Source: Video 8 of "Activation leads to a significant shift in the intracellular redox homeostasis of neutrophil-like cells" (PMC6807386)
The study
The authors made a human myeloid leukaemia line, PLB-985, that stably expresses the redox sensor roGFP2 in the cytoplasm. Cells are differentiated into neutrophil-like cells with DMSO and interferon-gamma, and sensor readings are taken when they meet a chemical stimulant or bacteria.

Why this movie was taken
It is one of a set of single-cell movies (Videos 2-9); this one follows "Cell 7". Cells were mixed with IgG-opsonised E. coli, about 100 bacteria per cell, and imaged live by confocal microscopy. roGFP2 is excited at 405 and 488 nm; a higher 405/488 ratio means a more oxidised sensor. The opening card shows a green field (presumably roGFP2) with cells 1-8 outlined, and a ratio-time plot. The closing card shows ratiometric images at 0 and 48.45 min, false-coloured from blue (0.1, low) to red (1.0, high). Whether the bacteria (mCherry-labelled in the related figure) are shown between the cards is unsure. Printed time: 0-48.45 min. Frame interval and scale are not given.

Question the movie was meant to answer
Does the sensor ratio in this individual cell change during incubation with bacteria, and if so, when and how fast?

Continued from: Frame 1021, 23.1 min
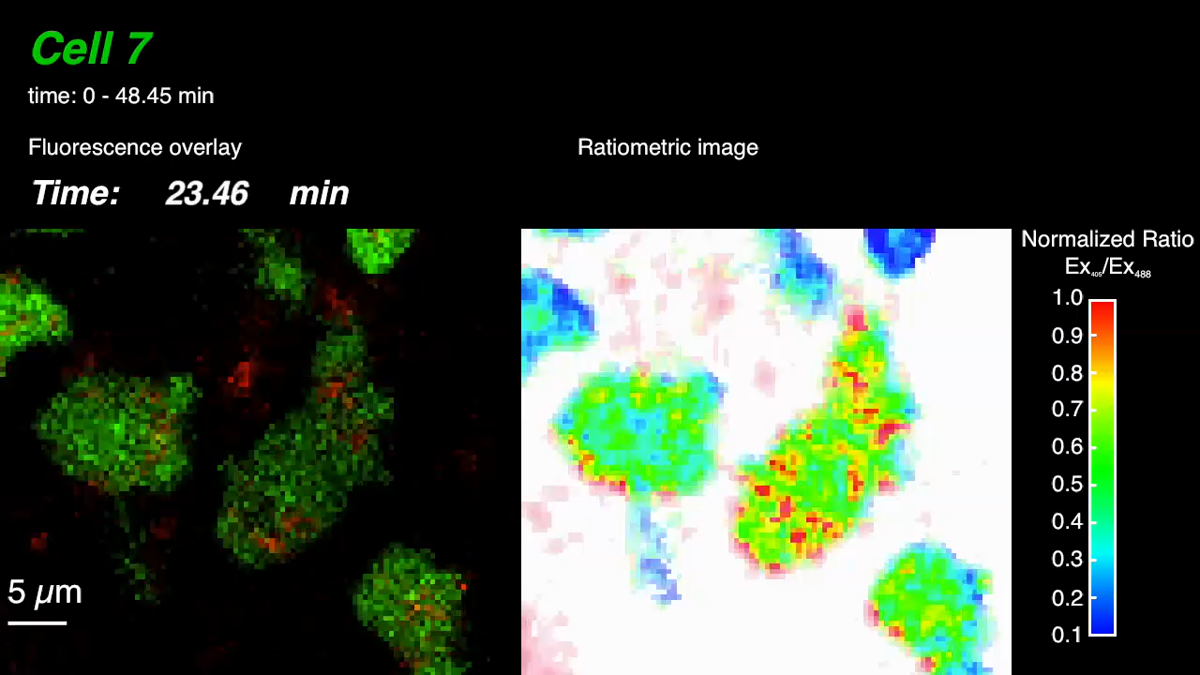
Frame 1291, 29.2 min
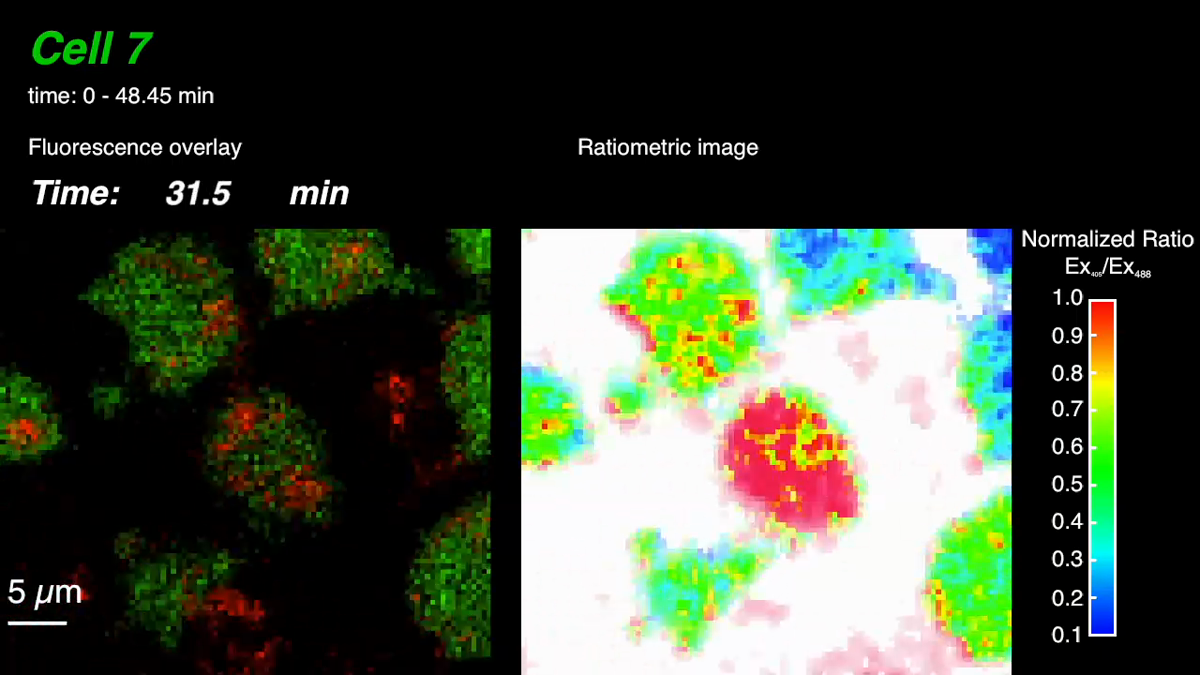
Cell 7's cytosol climbs quickly again, from a noisy 0.5-0.8 (mean near 0.75) at 24.78 min to about 0.9 by 26-27 min, roughly 0.05 units per minute, then stays there through 31.5. Oxidant delivery has outrun repair. The plateau probably means few reduced roGFP2 molecules remain: this sensor's midpoint lies near -280 mV, so it can be fully oxidised under conditions that leave much glutathione reduced (PMC3863748). The plotted dip to about 0.7 near 28 min is absent from the ratio images, so it is probably not a real re-reduction; a mildly oxidised neighbour touches Cell 7 at about 26.8-27.9 min and may have entered the measured region.

The heavy bacterial load comes only after this. mCherry covers about 5% of Cell 7 during the climb, then reaches about 20% between 30 and 31.5 min, gathering in two clusters beneath the rim. Saturation therefore needed few visible bacteria, and an oxidised cell still seems able to collect more, though bacteria moving into the focal plane would look similar. Cell 7 also rounds, sends out lobes at 30.18 and compacts again, so actin remodelling continues.

The adjacent neighbour carries mCherry at its edge by about 24.4 and again at 27.5-28.9 min, at 0.4-0.5, and rises to about 0.65 by 31.5, repeating Cell 7's order of bacteria first, oxidation later. Other cells remain near 0.1-0.35, still favouring cell-by-cell responses.

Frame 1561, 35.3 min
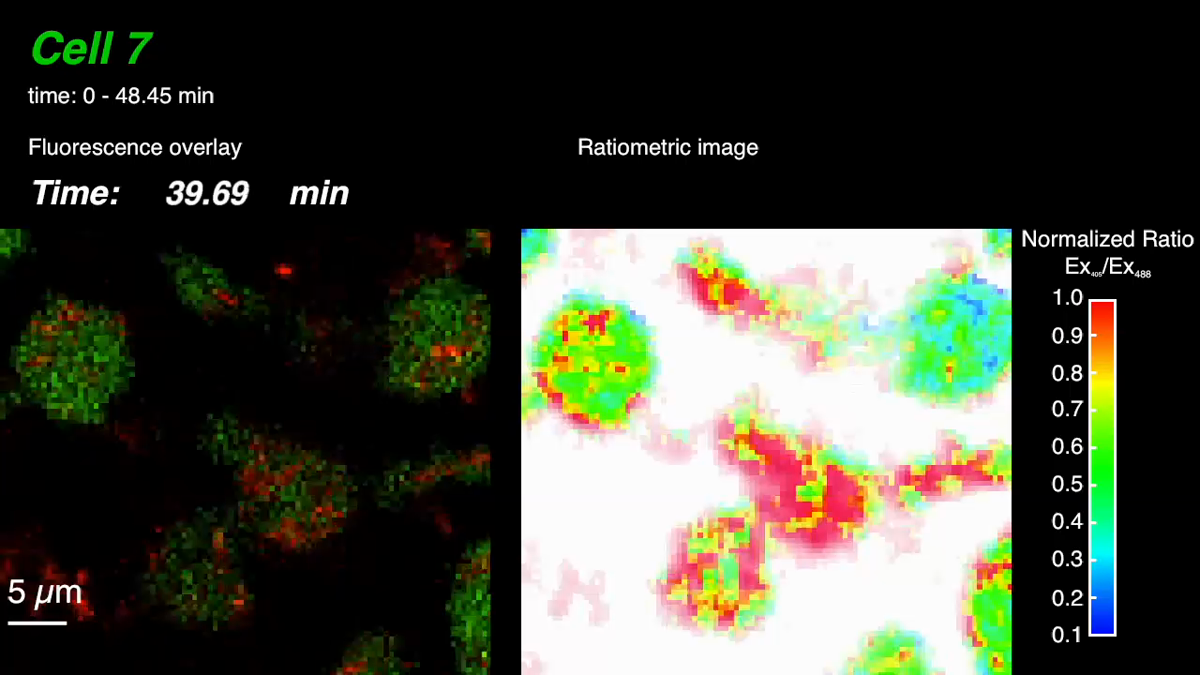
Cell 7 stays at its oxidative plateau. Its cytosol reads mostly 0.8-1.0 from 31.5 to 39.69 min, with no sustained recovery, so glutathione and thioredoxin repair has not visibly regained control. Saturation would hide any further oxidation. The cell still works mechanically: it extends a lobe of roughly 5 µm at 34.26 min, has an mCherry rod beside a lobe at 35.58, largely rounds up, then stretches to about 16 µm by 39.69. Actin remodelling therefore probably continues, and the mCherry over about a fifth of its outline fits several bound or engulfed bacteria.

The adjacent neighbour holds near 0.65 (0.5-0.8) throughout instead of following Cell 7 to the top, perhaps because oxidant delivery and repair are closer to balance there. A phagocyte below Cell 7, probably the same one throughout, climbs from about 0.3-0.6 to 0.6-1.0 after lying beside mCherry clusters. A round cell with overlapping mCherry creeps only to about 0.3-0.6, and another, with little mCherry, stays near 0.2 at 33-37 min. Bacterial load, true uptake, oxidase activity or antioxidant capacity probably sets each cell's response.

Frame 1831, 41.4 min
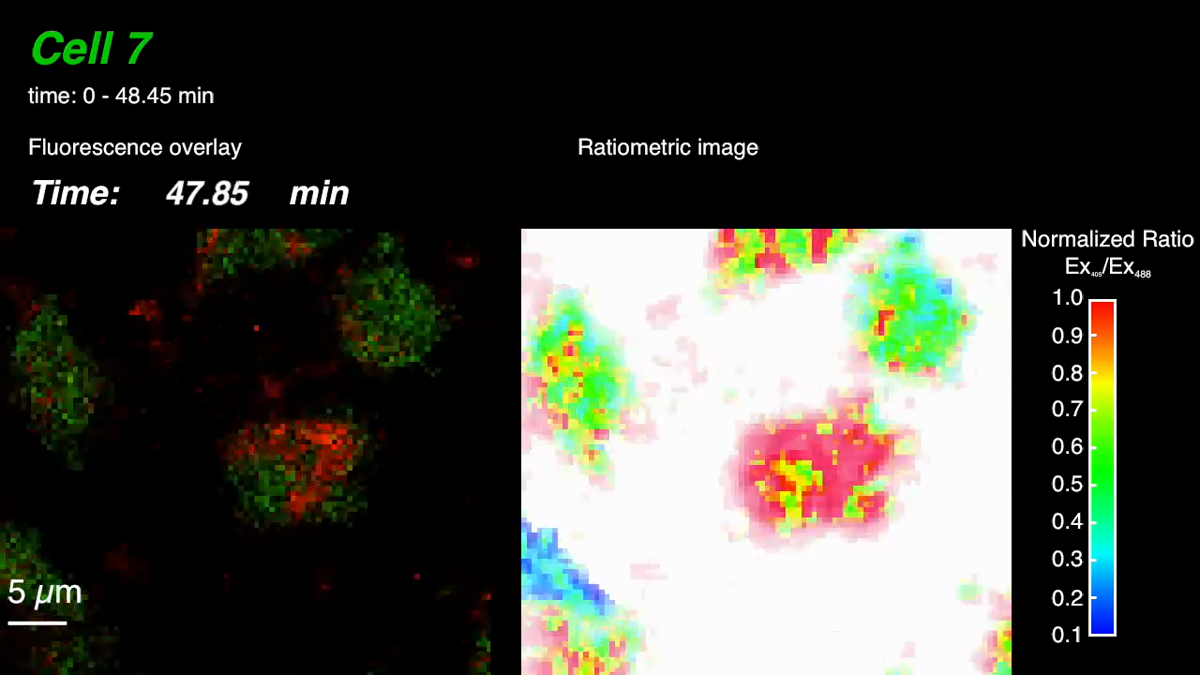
Cell 7 carries a growing bacterial load while its cytosol stays oxidised, with no sustained recovery. mCherry lines part of its rim as it rounds to about 11 µm at 42.33 min, strengthens by 43.77, and gathers mainly into one half from 45.09 to 47.85, leaving the roGFP2-rich cytoplasm in the other. Continued capture and clustering of phagosomes would explain this, though bound bacteria or a focal shift could contribute.

The body still reads mostly 0.8-1.0. At 47.85 min, patches near 0.5-0.8 lie mainly where mCherry is sparse, so bacterial signal may inflate the highest values; a brief patchy drop is not evidence of repair. Cell 7 rounds, elongates to about 15 µm and compacts again, so it probably remains mechanically active.

One neighbour stays around 0.5-0.8 and another is strongly oxidised, while a third reads only 0.1-0.3 late on, so the responses remain individual.

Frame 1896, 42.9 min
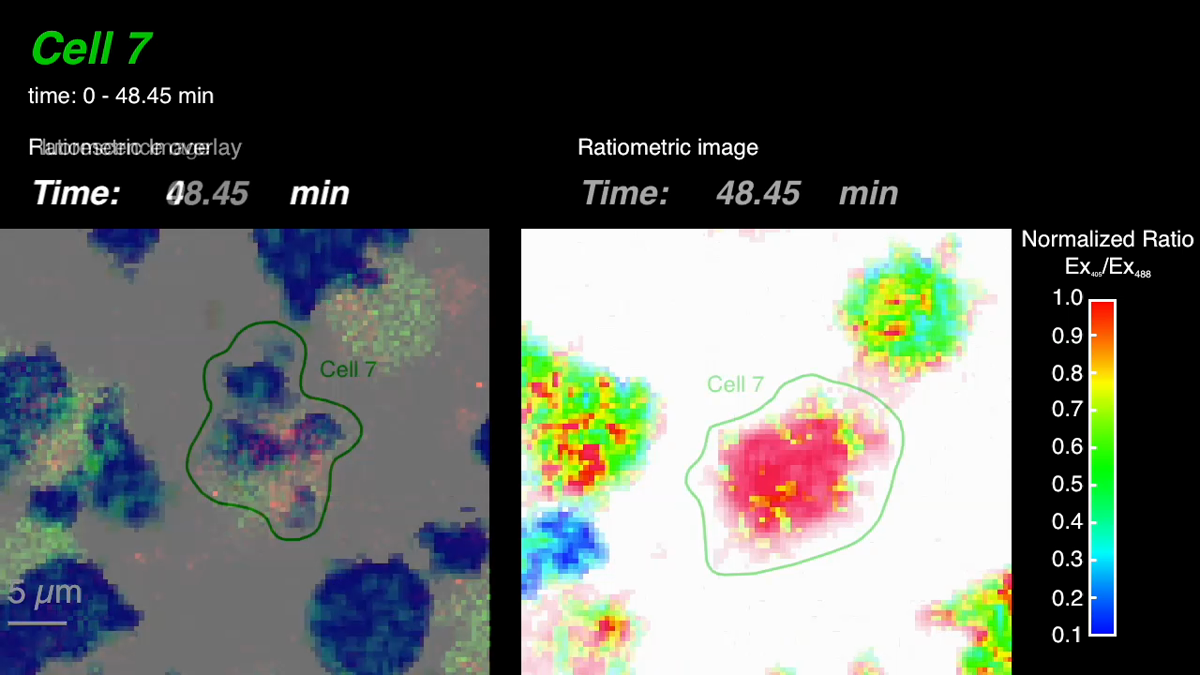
Cell 7 ends the recording with its cytosol still strongly oxidised: over the last 0.6 min, to 48.45 min, most of the body reads 0.9-1.0. Patches below 0.8 come and go, covering about 5-15% of the body without spreading, so antioxidant repair has not visibly regained control. mCherry stays packed into one half, consistent with clustered phagosomes. The opposite, roGFP2-richer half averages about 0.9-0.95, so bacterial fluorescence cannot explain the oxidised state.

The low values now appearing over Cell 7 are the time-zero image fading in for comparison, not re-reduction. They show how far the cytosol has moved, from about 0.1-0.3 in separate lobes to near the top of the scale in one compact body.

A reduced neighbour, at about 0.15-0.35, carries little visible mCherry, while one containing mCherry reads about 0.5-1.0. With the bacteria-first order seen earlier, this fits oxidation driven by each cell's own phagocytic response, although bacterial contact alone did not always trigger it.

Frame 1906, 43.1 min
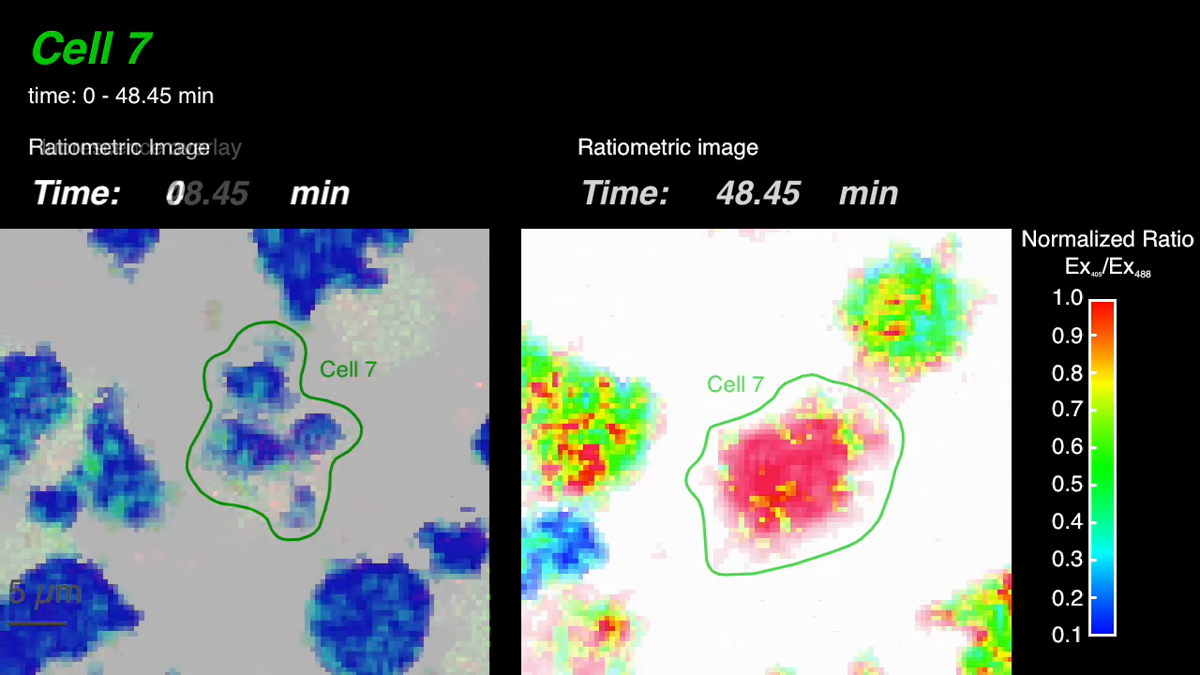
Cell 7 does nothing new here, because its clock has stopped at 48.45 min. The mCherry and roGFP2 signals are fading only because the final overlay is giving way to the time-zero ratio image, so no bacteria or sensor are being lost.

Start and end can now be compared directly. At time zero every phagocyte in the field, including all the lobes of Cell 7, holds its cytosol near 0.1-0.3, with slightly higher values mostly at thin, dim edges where the ratio is noisy. By the end the population has diverged: Cell 7 reads mostly 0.9-1.0, several neighbours about 0.4-0.8 with higher patches, and one still about 0.15-0.35. That reduced cell argues against bleaching, laser-driven oxidation or a shared change in the medium as the main cause. It was not in view throughout, but the wide-field movie of the same culture supports the point: a round cell there holds near 0.2 from about 41 to 101 min while its sensor signal fades. A common reduced starting state with different outcomes fits cell-specific differences in phagocytosis, oxidase activity or antioxidant capacity.

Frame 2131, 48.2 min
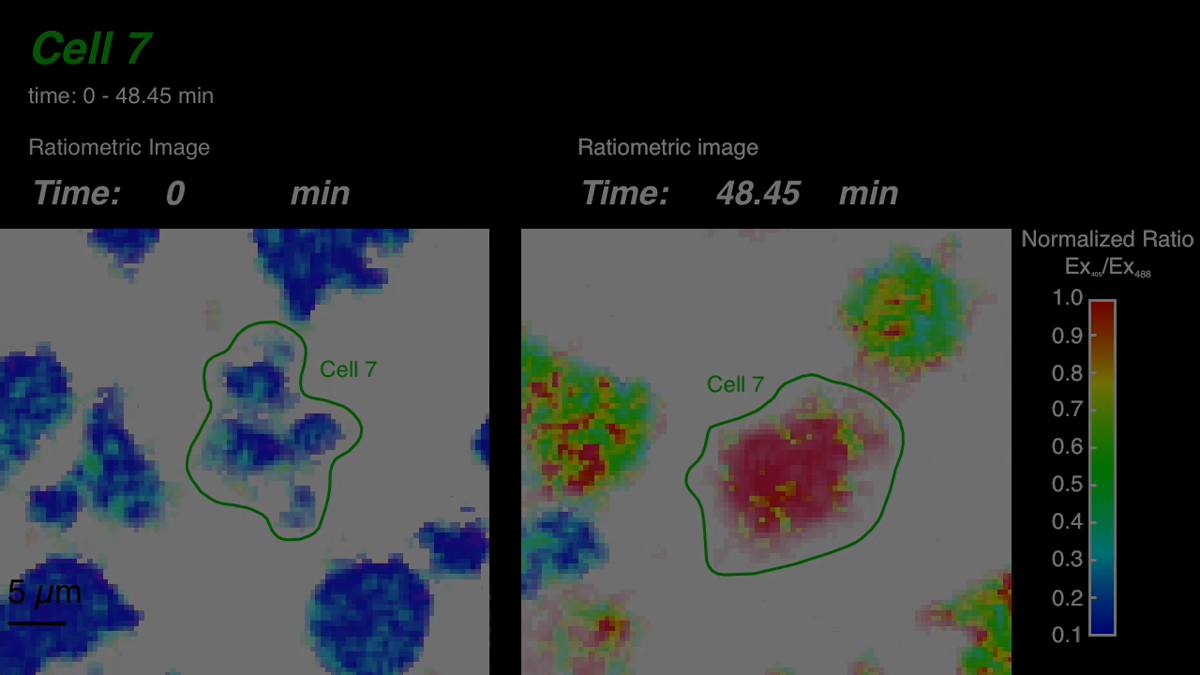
Cell 7 does not change here: both ratio images are frozen and simply fade out together, so the dimming is not loss of sensor or re-reduction. The comparison answers the question for this cell. Its cytosol went from about 0.1-0.3 to near or at the top of the scale, where the display may hide further differences, with only small patches near 0.5-0.8.

The movie shows bacteria meeting Cell 7 before its sensor oxidised, and no sustained recovery by 48.45 min. Phagosomal NADPH oxidase is the probable oxidant source: in the same cell line, oxidation of a sensor inside engulfed bacteria needs NOX2 (PMC5839695). Without an oxidase inhibitor or oxidase-deficient cells, though, this movie cannot prove it for the phagocyte's own cytosol. Nor can it tell engulfed from surface-bound bacteria, or show how long oxidation lasts.

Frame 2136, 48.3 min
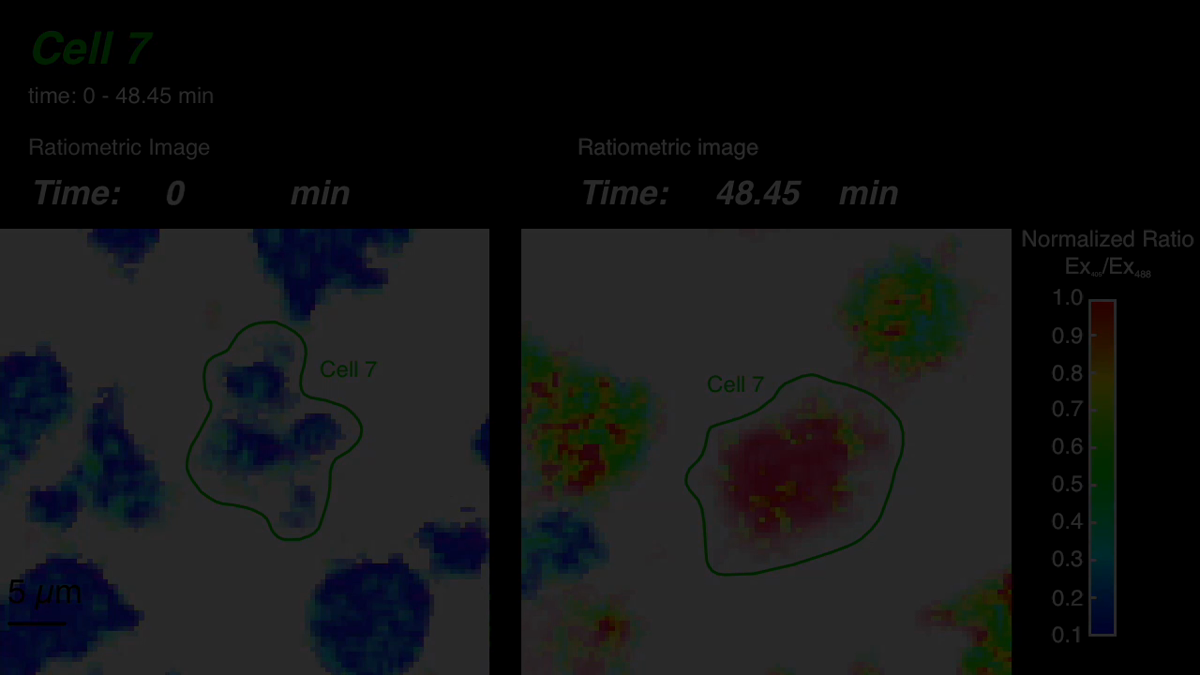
Cell 7 and its neighbours do nothing new: the same two frozen ratio images only fade further, and every cell keeps its ratio as it dims, so this is neither sensor loss nor re-reduction. Cell 7's last measured state remains a strongly oxidised cytosol at 48.45 min.

The still image does show what partial oxidation looks like in a less affected phagocyte. The round neighbour above Cell 7 reads mostly about 0.4-0.8, near 0.7 on the side where its mCherry lies and near 0.5 on the other. The same tilt held through the last 1.4 min of recording, about 0.5-0.7 against 0.4-0.55, so it is not just pixel noise. Its antioxidant systems are probably still keeping part of the roGFP2 reduced, whereas Cell 7 is near the top of the scale. Phagosomes clustered on one side could raise the ratio there, but small redox molecules should mix across a cell this size within seconds, so out-of-focus bacterial fluorescence is at least as likely a cause of the slope. A single still cannot show whether this neighbour was still oxidising or holding steady.

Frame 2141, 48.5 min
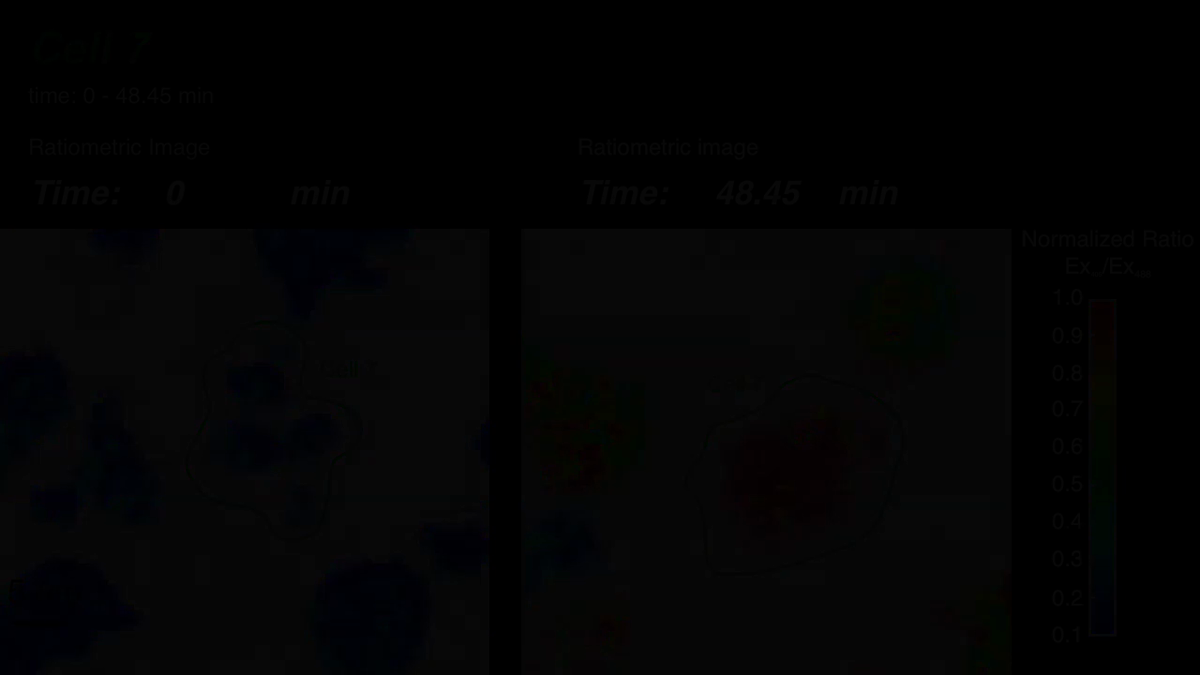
Cell 7 and its neighbours show no new biology here. The same two frozen ratio images have almost faded out, and the blocky texture now crossing the cells is compression in a nearly black frame, so it cannot be read as local redox change. Cell 7's last real measurement is still a strongly oxidised cytosol at 48.45 min, against 0.1-0.3 in all its lobes at the start.

The movie therefore ends with the cell's antioxidant systems not visibly back in control. Whether glutathione and thioredoxin would later reduce roGFP2 again, or whether lasting oxidation precedes cell death, lies beyond this recording.

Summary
Neutrophil-like cells bind IgG-coated bacteria through Fc receptors, engulf them and normally assemble NADPH oxidase on the phagosome. Cytosolic roGFP2 reports whether oxidants outrun the cell's glutathione and thioredoxin systems.

Cell 7 began reduced, at 0.1-0.3 in all its lobes, and met mCherry bacteria from about 3.4 min without visible oxidation. At about 9.1-10.4 min it reached a process to bacteria coating its neighbour's edge, formed a dark pocket edged with mCherry and drew a rod into its body. The faster oxidation began within about a minute: about 0.3 at 11 min, 0.4-0.6 at 15.42 and a noisy 0.5-0.8 at 20.70. It reached about 0.9 by 26-27 min and stayed high to 48.45. Most of the mCherry gathered only later, covering about 5% of the cell during the climb, 20% soon after 31 min and 35% at the end. Cell 7 kept changing shape throughout.

Neighbours diverged from the same reduced start: one at the edge was ahead of Cell 7, another held near 0.65 for over 10 min, and some stayed low. Phagosomal oxidase is the probable oxidant source but was not tested here.

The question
Yes: Cell 7's sensor ratio rises. Ratio images are low at 3.03 min, intermediate to high at 23.46 and near the top of the scale at 48.45. The opening plot gives a baseline near 0.22, a slow onset at about 7-8 min that steepens near 10, and a plateau near 0.9 by about 30 min. The printed rate is 0.029 per min. The plotted rise averages about 0.03, and about 0.055 between 20 and 27 min. The images agree on start and end but not on every step: they level off at about 20.5-23.5 min, where the plot climbs, and lack its dip near 28 min. These details should not be read as redox events.

The cause is answered only partly. Bacteria arrived before oxidation, but uptake was not separated from surface binding, and saturation may hide later oxidation. Bacterial fluorescence is not the explanation: leaving out mCherry pixels barely changes the cell's mean. Bleaching is also unlikely as the main cause, since a cell in the wide-field movie of this culture stays near 0.2 from about 41 to 101 min.

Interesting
1. Few visible bacteria accompanied nearly the whole oxidation, and it began within a minute of an apparent capture. In this cell line a sensor inside engulfed bacteria oxidises within seconds, and this needs NOX2 (PMC5839695), so the slower cytosolic rise probably reflects buffering by the phagocyte. Confidence is moderate, because one plane can miss bacteria. Test: three-dimensional imaging with a pH-sensitive or outside-only bacterial label to time each engulfment against the ratio.

2. Cells responded on individual schedules, and overlapping bacteria did not always suffice: a neighbour touching Cell 7 near 18 min stayed at about 0.2-0.3. The companion movies print 0.014 per min for Cell 6 and 0.035 for Cell 8, against 0.0098 for the population curve, so averaging staggered cells makes the culture look slower than Cells 6, 7 or 8. I am fairly confident of the difference, not its cause. Test: score true uptake per cell, add an oxidase inhibitor or use oxidase-deficient cells, then calibrate each sensor with oxidant and reductant.

3. Cell 7 still extended lobes, rounded up and apparently gathered bacteria while reading 0.8-1.0, so actin remodelling probably tolerates this redox state, or the sensor saturates before damage. Confidence is moderate. Test: combine an actin reporter, a viability dye, a less easily oxidised roGFP and longer imaging to look for recovery or death.

